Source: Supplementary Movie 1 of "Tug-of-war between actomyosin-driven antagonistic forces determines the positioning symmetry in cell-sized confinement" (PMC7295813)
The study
The authors enclose cytoplasmic extract from Xenopus laevis eggs in water-in-oil droplets, as a cell-free model of cytoplasm inside a cell boundary, and ask how actin and myosin affect the position of internal structures in confined spaces of different sizes.

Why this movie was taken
It is the basic control recording, with no actin or myosin drug and no added actin-associated protein. The extract is in metaphase and contains nocodazole, which blocks microtubule polymerisation. The droplet is coated with a single layer of egg phospholipid and held between PDMS-coated glass in a chamber 100 µm high. Left: fluorescence of TMR-LifeAct, shown in yellow, which binds actin filaments but not actin monomers. Right: bright field of the same droplet, in which organelles in the extract can be seen. Epi-fluorescence microscope, one frame every 3 s, printed clock 0:00 to 3:00 (min:s). At 0:00 the temperature was raised from 0 to 20 °C to start actin polymerisation. Scale bars 100 µm.

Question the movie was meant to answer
Once actin polymerisation is started, how do the actin filaments and the other contents of the droplet become distributed, and how does this change over time?

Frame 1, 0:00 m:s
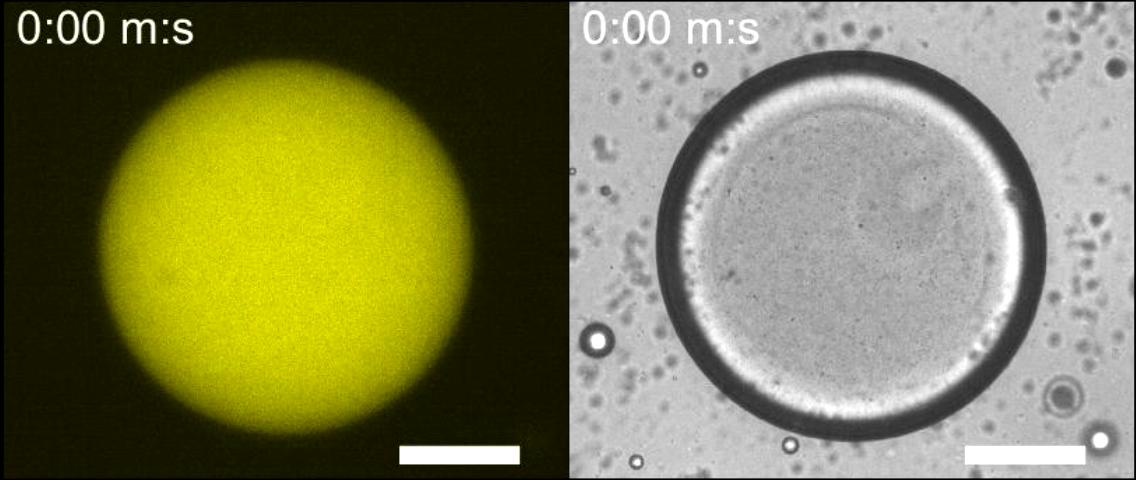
The droplet is a cell-sized parcel of metaphase frog egg cytoplasm, carrying actin, its nucleators and crosslinkers, myosin II, an energy supply, and organelles such as yolk and membrane vesicles, bounded by an egg phospholipid monolayer in place of a plasma membrane. At about 300 µm across in a 100 µm chamber it is a flattened disc. Nocodazole removes microtubules, so any large-scale organisation should come mainly from actomyosin. In other egg-extract work, warming lets actin assemble into a crosslinked network that myosin contracts, while turnover returns monomers for new assembly. The experiment asks whether such a network, pulling on itself and perhaps gripping the boundary, can move and position what is embedded in it.

Now, just as warming begins, the cytoplasm is still mixed. TMR-LifeAct is spread evenly with no cables, cortex or clump; because free probe also fluoresces, this cannot tell unpolymerised actin from a sparse, uniform meshwork, though the cold start favours little filament. The fainter rim is probably just the thinner, curved droplet edge in epi-fluorescence. In bright field, fine organelle granules are scattered throughout, with one faint, slightly clearer patch off-centre, so no force has yet sorted the contents.

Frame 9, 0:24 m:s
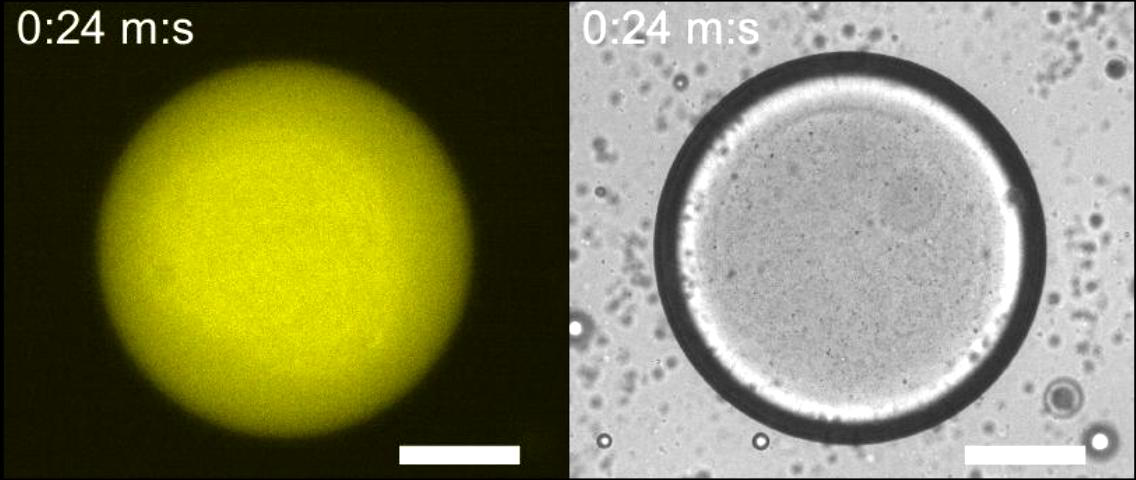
Actin has now probably assembled into a network connected enough for myosin II to pull it inward as one body. TMR-LifeAct stays nearly even for only about the first 10 s. It then fades first beside the boundary, and the fading front moves inward at about 2–3 µm/s while, from about 0:18, the interior brightens. The droplet outline barely changes, so edge thinning, which may explain the original faint rim, cannot explain this widening. The lag probably covers warming, filament growth and crosslinking: until filaments link up, motors have nothing continuous to pull on.

Loss starts at the periphery probably because inner network is pulled from all sides, whereas the outermost layer is pulled only inward unless it is anchored to the lipid. The remaining peripheral signal could be free probe or sparse filaments.

Organelles are already being carried. From about 0:15 granules drift inward, fastest toward the periphery (nearly 2 µm/s by 0:24) and slowest near the centre, as in a gel contracting throughout. They still look scattered because they have not travelled far. The off-centre patch now looks rounded and slightly darker; it could be an early organelle cluster or a focus effect.

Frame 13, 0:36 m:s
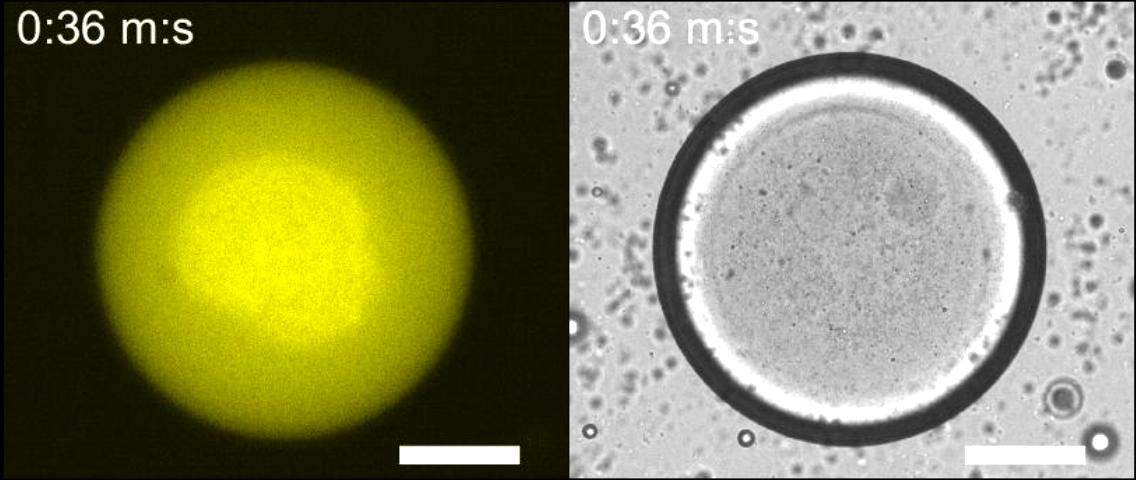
Myosin II is probably now compacting the actin network as a single crosslinked gel that has let go of most of the boundary. Between 0:24 and 0:36 the TMR-LifeAct-rich region shrinks from roughly 230 to 165 µm across, its edge moving inward at about 2–3 µm/s and sharpening as the interior brightens. No actin strands visibly bridge the gap to the lipid. The body keeps the same indented side as it shrinks, as expected if stress passes through a connected gel rather than filaments dissolving at random.

Outside it, considerable signal remains, consistent with free probe or filaments left behind or newly assembled; the gel must also squeeze out cytosol to compact.

Organelles travel with the gel. Granules inside it move inward faster the farther out they are, from about 0.4 µm/s near the centre to 1.7 µm/s at 80 µm, so the gel shortens by about 2% per second throughout. Granules left outside its edge slow almost to a stop. This favours a gel dragging trapped organelles over filaments disappearing from the rim. No cluster is obvious yet because spacing has only begun to close; the coarser, darker look of granules comes partly from a focus change near 0:30. The off-centre patch stays in place while granules around it move, so it probably lies at a chamber surface.

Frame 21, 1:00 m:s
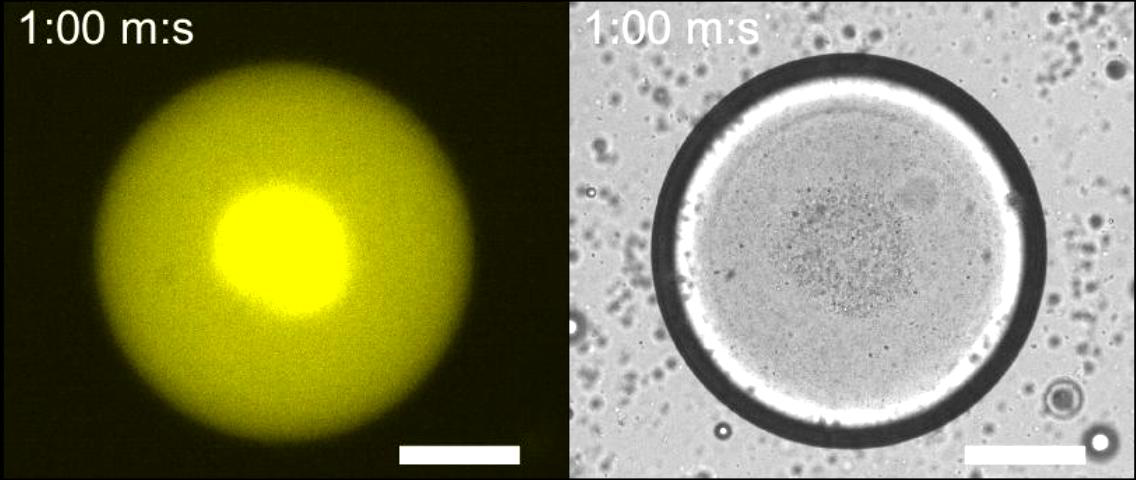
The contracting actin gel has now gathered the organelles it carries into a visible cluster, so actomyosin contraction has become sorting of cytoplasmic contents. As the TMR-LifeAct-rich body shrinks from about 165 to 115 µm across, granules concentrate beneath it, visibly from about 0:45, and by 1:00 form a dense central cluster of nearly the same size, with the surrounding cytoplasm partly cleared. With microtubules blocked, the likeliest mechanism is that the mesh traps or binds organelles and drags them inward; their motion has tracked the gel since it began to contract.

Inward edge speed falls from roughly 1.4 to 0.4 µm/s. The shrinking radius alone does not explain this, because granule speed relative to radius also drops, from about 2% to under 1% per second. Packed filaments and organelles probably resist compression, and cytosol drains more slowly through narrower pores. The body also rounds up, softening its indentation, near the droplet centre. LifeAct saturates there, hiding further densification.

The off-centre patch stays put at the cluster's edge while granules move inward, as do some peripheral granules, so these are apparently not held by the gel.

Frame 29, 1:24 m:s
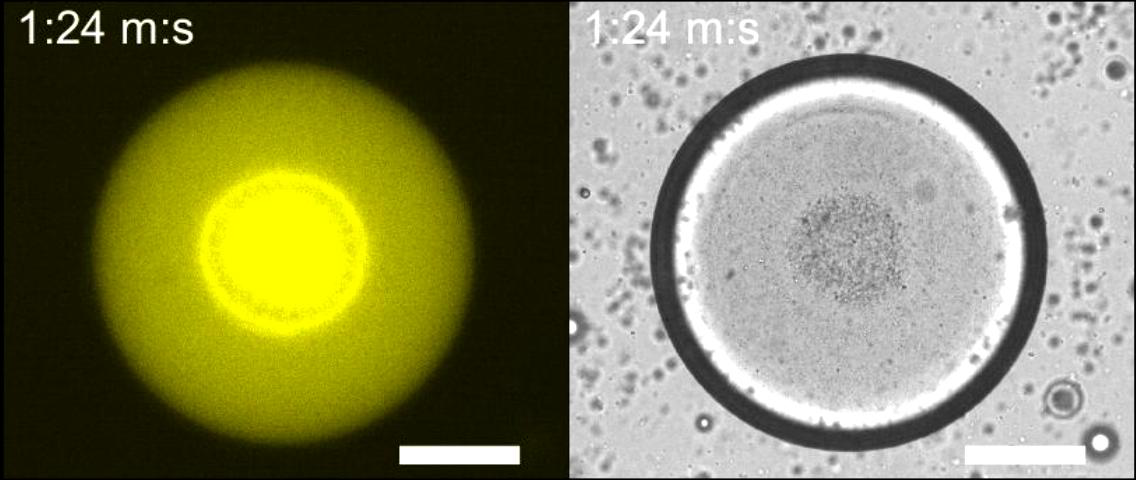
The actin cytoskeleton has begun a second round of contraction, so the system is repeating rather than simply collapsing once. While the first gel barely compacts further (about 115 to 110 µm by 1:12), LifeAct at the droplet rim starts to fall at about 1:02, and a faint, uneven LifeAct ring appears around the gel by 1:09, roughly 200 µm across. It closes to about 140 µm by 1:24, becoming brighter and rounder. Probably the cytoplasm left outside the first gel kept assembling actin until it linked up enough for myosin to pull it off the boundary and inward as a new shell. An inward-moving front of polymerisation could look similar. Other work on such droplets also places the origin of these waves at the boundary (PMC13639344).

The ring first moves at about 3 µm/s, like the first contraction, then at about 1.5 µm/s, perhaps as it densifies and meets the core. Its near concentricity with the droplet suggests balanced inward pull that could help centre the organelle cluster, now slightly tighter. The ring passes the off-centre patch and a peripheral granule without moving either; the patch shrinks in place, again suggesting weak coupling to actin.

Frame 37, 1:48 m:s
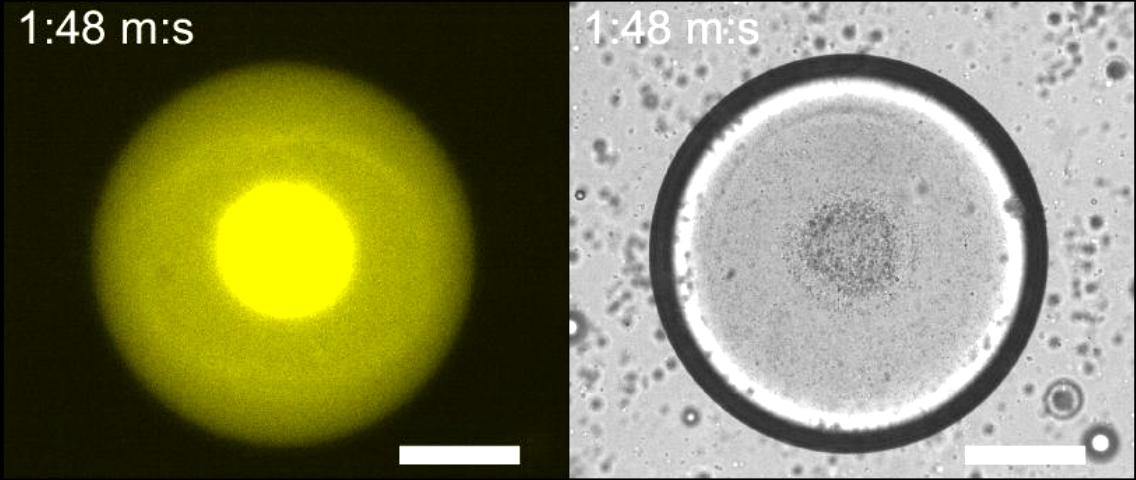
The actin cytoskeleton has finished a second contraction and is starting a third, so the contraction looks periodic. LifeAct fills the gap between shell and core by about 1:33, leaving one saturated body that shrinks from about 128 to 119 µm by 1:48. It is still wider than the roughly 110 µm first gel, as expected if new network was added around it. Its edge slows from about 0.7 to 0.3 µm/s, probably as packed material resists compression.

A new LifeAct arc appears at 1:45 and is clearer at 1:48, following the previous wave by about 42 s. Surrounding cytoplasm probably rebuilt a network from recycled or remaining actin until myosin could pull it together. The ring is uneven, closest to the core on one side, so linkage or detachment may not be simultaneous.

The organelle cluster tightens from about 93 to 82 µm, and a looser granule halo forms around it, favouring shell-driven transport over a polymerisation front alone. The cluster also shifts 3–4 µm by 1:39, toward the side where the shell lay nearest, and has come about halfway back by 1:48. The shell probably joins the core on that side first and pulls unevenly, so the cluster is not rigidly fixed. The off-centre patch keeps shrinking in place, still apparently uncoupled.

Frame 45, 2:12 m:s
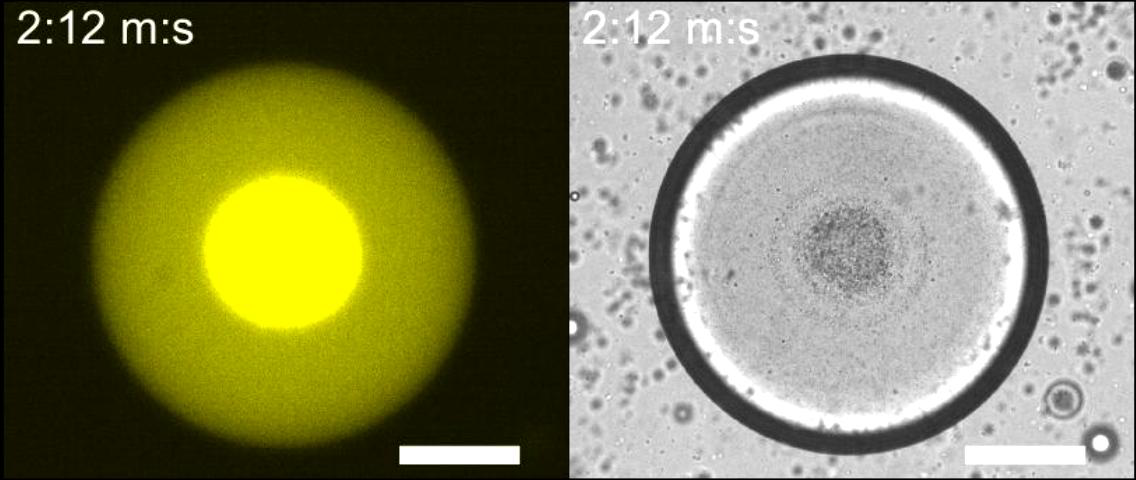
The actomyosin system has completed a third inward sweep, adding another actin layer around the central gel. The LifeAct ring, now complete, closes from about 205 to 150 µm mean diameter between 1:51 and 2:03, brightening and becoming rounder. Its edge moves at about 2 µm/s, slowing to about 1 µm/s as the gap to the core fills by about 2:09. The core shrinks only slightly, so it acts as a compact obstacle that the new shell packs against.

The merged body is about 133 µm across, only slightly wider than at the same stage of the second contraction (about 131 µm). Most of the added network is therefore offset, probably by compaction and by older filaments disassembling and returning monomers. No fourth ring has appeared, consistent with the roughly 42 s interval.

Dense organelles remain a tighter cluster, well inside the LifeAct body, and back near its earlier position after the sideways shift. A faint arc of granules moves inward at the shell's outer edge, from about 82 µm radius at 1:57 to 63 µm at 2:12, so the shell itself carries organelles. The first contraction probably swept up most of them, leaving later shells less to carry. The off-centre patch has nearly faded in place.

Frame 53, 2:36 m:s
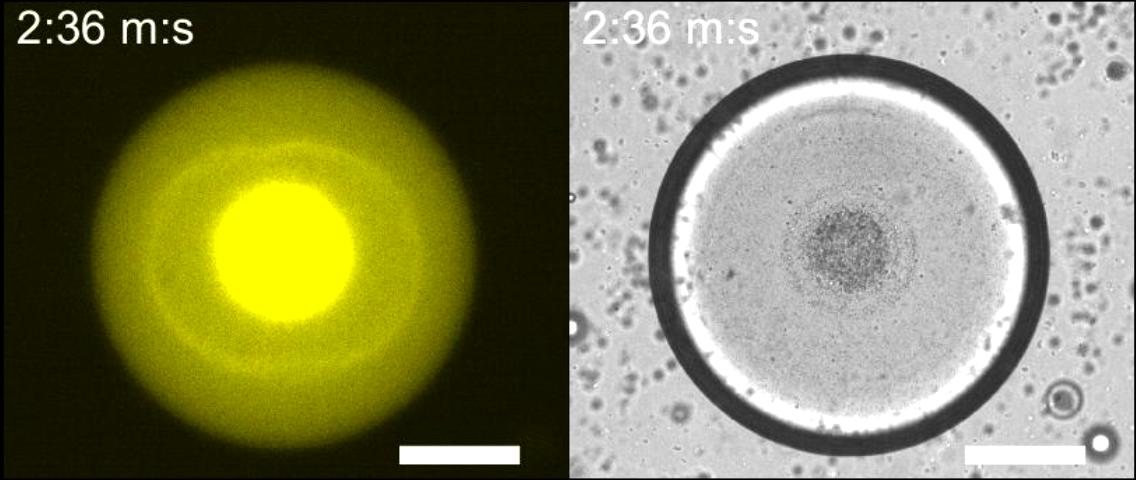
The actomyosin system has launched a fourth contraction, after a quiet phase in which network was probably rebuilding. LifeAct outside the core stays nearly even until 2:27; by 2:33 a ring surrounds the core and the cytoplasm outside it is fading. The ring's edge moves inward at about 3 µm/s, to 207 µm mean diameter at 2:36. This probably marks new filaments becoming linked enough for myosin to pull them off the periphery. The ring is oval and nearest the core on one side, so release is again uneven.

The previous ring reached this size about 45 s ago, slightly longer than the 42 s before it.

Meanwhile, the core compacts from about 133 to 120 µm, slowing as before. It nearly matches its size at 1:48, which came slightly earlier in the cycle, so turnover and compaction may offset most, though perhaps not all, of each new layer. The organelle cluster tightens slightly (about 74 to 70 µm), with its granule arcs persisting. It again shifts about 3 µm toward the side where the shell lay nearest, by 2:24, then returns as the next ring forms. Repeated contraction is thus maintaining the arrangement while the cluster keeps making small excursions.

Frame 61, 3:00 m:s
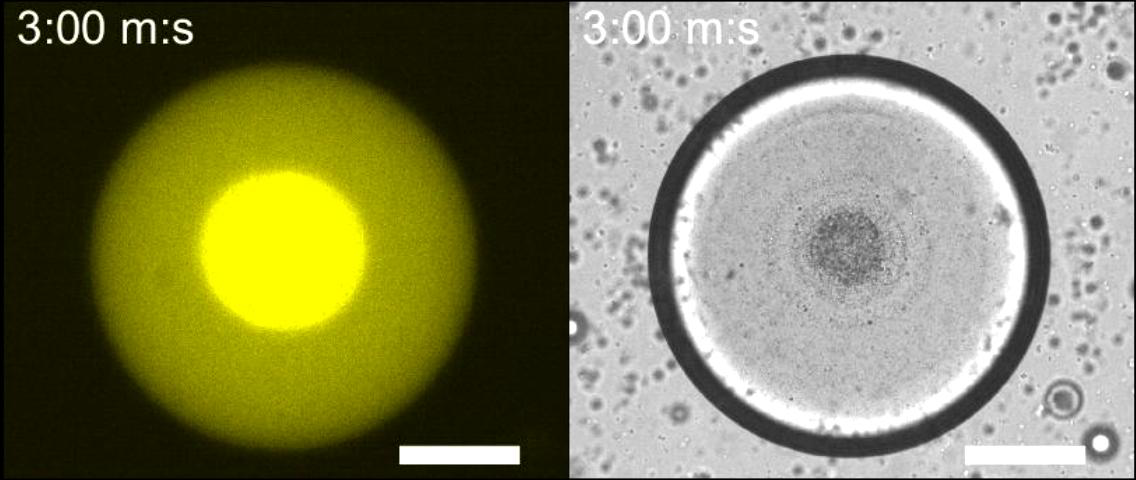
The actomyosin system has delivered its fourth layer to the central gel, so it is repeating a cycle that largely restores the same arrangement. The LifeAct ring closes from about 207 to 146 µm mean diameter by 2:51, thickening and brightening as network gathers. Its edge slows from about 3 to 1.5 µm/s, then to 0.5 µm/s after the shell merges with the core by 2:57. It remains oval but rounds up as it packs against the core.

The merged body measures about 137 µm, against about 132 µm at the same stage of the previous cycle. Compaction and probably filament disassembly therefore offset most of the added network, with a small net gain. This wave followed the last by about 44 s near the rim but 46 s further in, against about 42 s before. Much of the extra delay is slower travel: it crosses the outer 60 µm in about 23 s rather than 19 s. LifeAct outside is even again with no fifth ring, so network may be rebuilding there.

The organelle cluster stays near the centre, slightly tighter (about 66 µm), and another arc of granules has come in at the shell's outer edge. The cluster is starting to shift sideways again. A peripheral granule stays put as the ring passes, so it is probably stuck to a surface. Central positioning therefore persists through repeated contraction without microtubules.

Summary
Warming lets actin in the metaphase cytoplasm assemble and link into a network, which myosin II then probably contracts. LifeAct stays nearly even for about 10 s. The network then withdraws from the periphery and shrinks from about 230 µm at 0:24 to 165 µm at 0:36 and 115 µm at 1:00. Organelles move inward with it from about 0:15, faster the farther out they are, and form a visible cluster from about 0:45, so the contracting gel is a transporter throughout.

The cytoplasm left outside evidently keeps or regains actin, because new waves leave the droplet rim at about 1:02, 1:45 and 2:28. Each closes inward at about 3–4 µm/s, slows, carries a faint arc of granules and merges with the core. The merged body compacts between arrivals and is about 133 µm at 2:12 and 137 µm at 3:00, so addition seems mostly, not quite fully, balanced by compaction and probably filament turnover. The organelle cluster tightens further and stays near the centre to the end, with excursions of 3–4 µm each cycle. Myosin force, crosslinking and turnover are inferred here; the movie shows only the movement of probe and organelles.

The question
The movie answers the distribution question clearly. Actin goes from even (0:00) to a contracting body (0:36), then to a central mass fed by repeated concentric waves (1:24, with the merged state at 2:12 and 3:00). Organelles move with the gel from the start but look scattered at 0:36, are clustered at 1:00 and tighter at 3:00, with a few stationary granules left behind.

It answers the mechanism only partly. Nocodazole makes microtubules an unlikely cause, but without actin or myosin inhibition this movie shows neither to be required. Companion movies of other droplets support both: with cytochalasin D no cluster or wave forms, with phalloidin the waves stop after the first few, and high Y27632, which lowers myosin activity, gives one slow contraction without visible rings. The cluster forms near the centre and stays there, so the movie shows maintained centring and only small recoveries, not recovery from a large displacement. One droplet cannot show the effect of size.

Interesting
1. The organelle cluster separates from the outer actin mass. It narrows from roughly 95 µm (1:24) to 66 µm (3:00), while the LifeAct body returns to about 133–137 µm after each wave. Later shells carry only faint arcs of granules, perhaps because the first contraction swept up most organelles. The size difference is clear, the cause moderately likely. Confocal imaging of labelled organelles and photobleached actin would test it.

2. The last wave travels more slowly. Near the rim, waves follow each other at about 42 and then 44 s, but at 90 µm from the centre the intervals are about 41 and 46 s. Launching is therefore nearly regular, and the delay grows on the way in, perhaps because actin, a crosslinker or energy is becoming limiting or because the cytoplasm resists more. Confidence is low with two intervals. Longer recordings, added ATP-regenerating mix or altered cofilin would test it.

3. Rings form unevenly, nearer the core on one side. After the second and third contractions the cluster shifts 3–4 µm toward that side, then returns as the next wave starts. The core is therefore not rigidly held; an early-merging side of the shell may pull it, and the next wave may rebalance it. The movement is clear, the cause uncertain. Displacing the core with a magnetic bead, with and without myosin inhibition, would test whether waves recentre it.

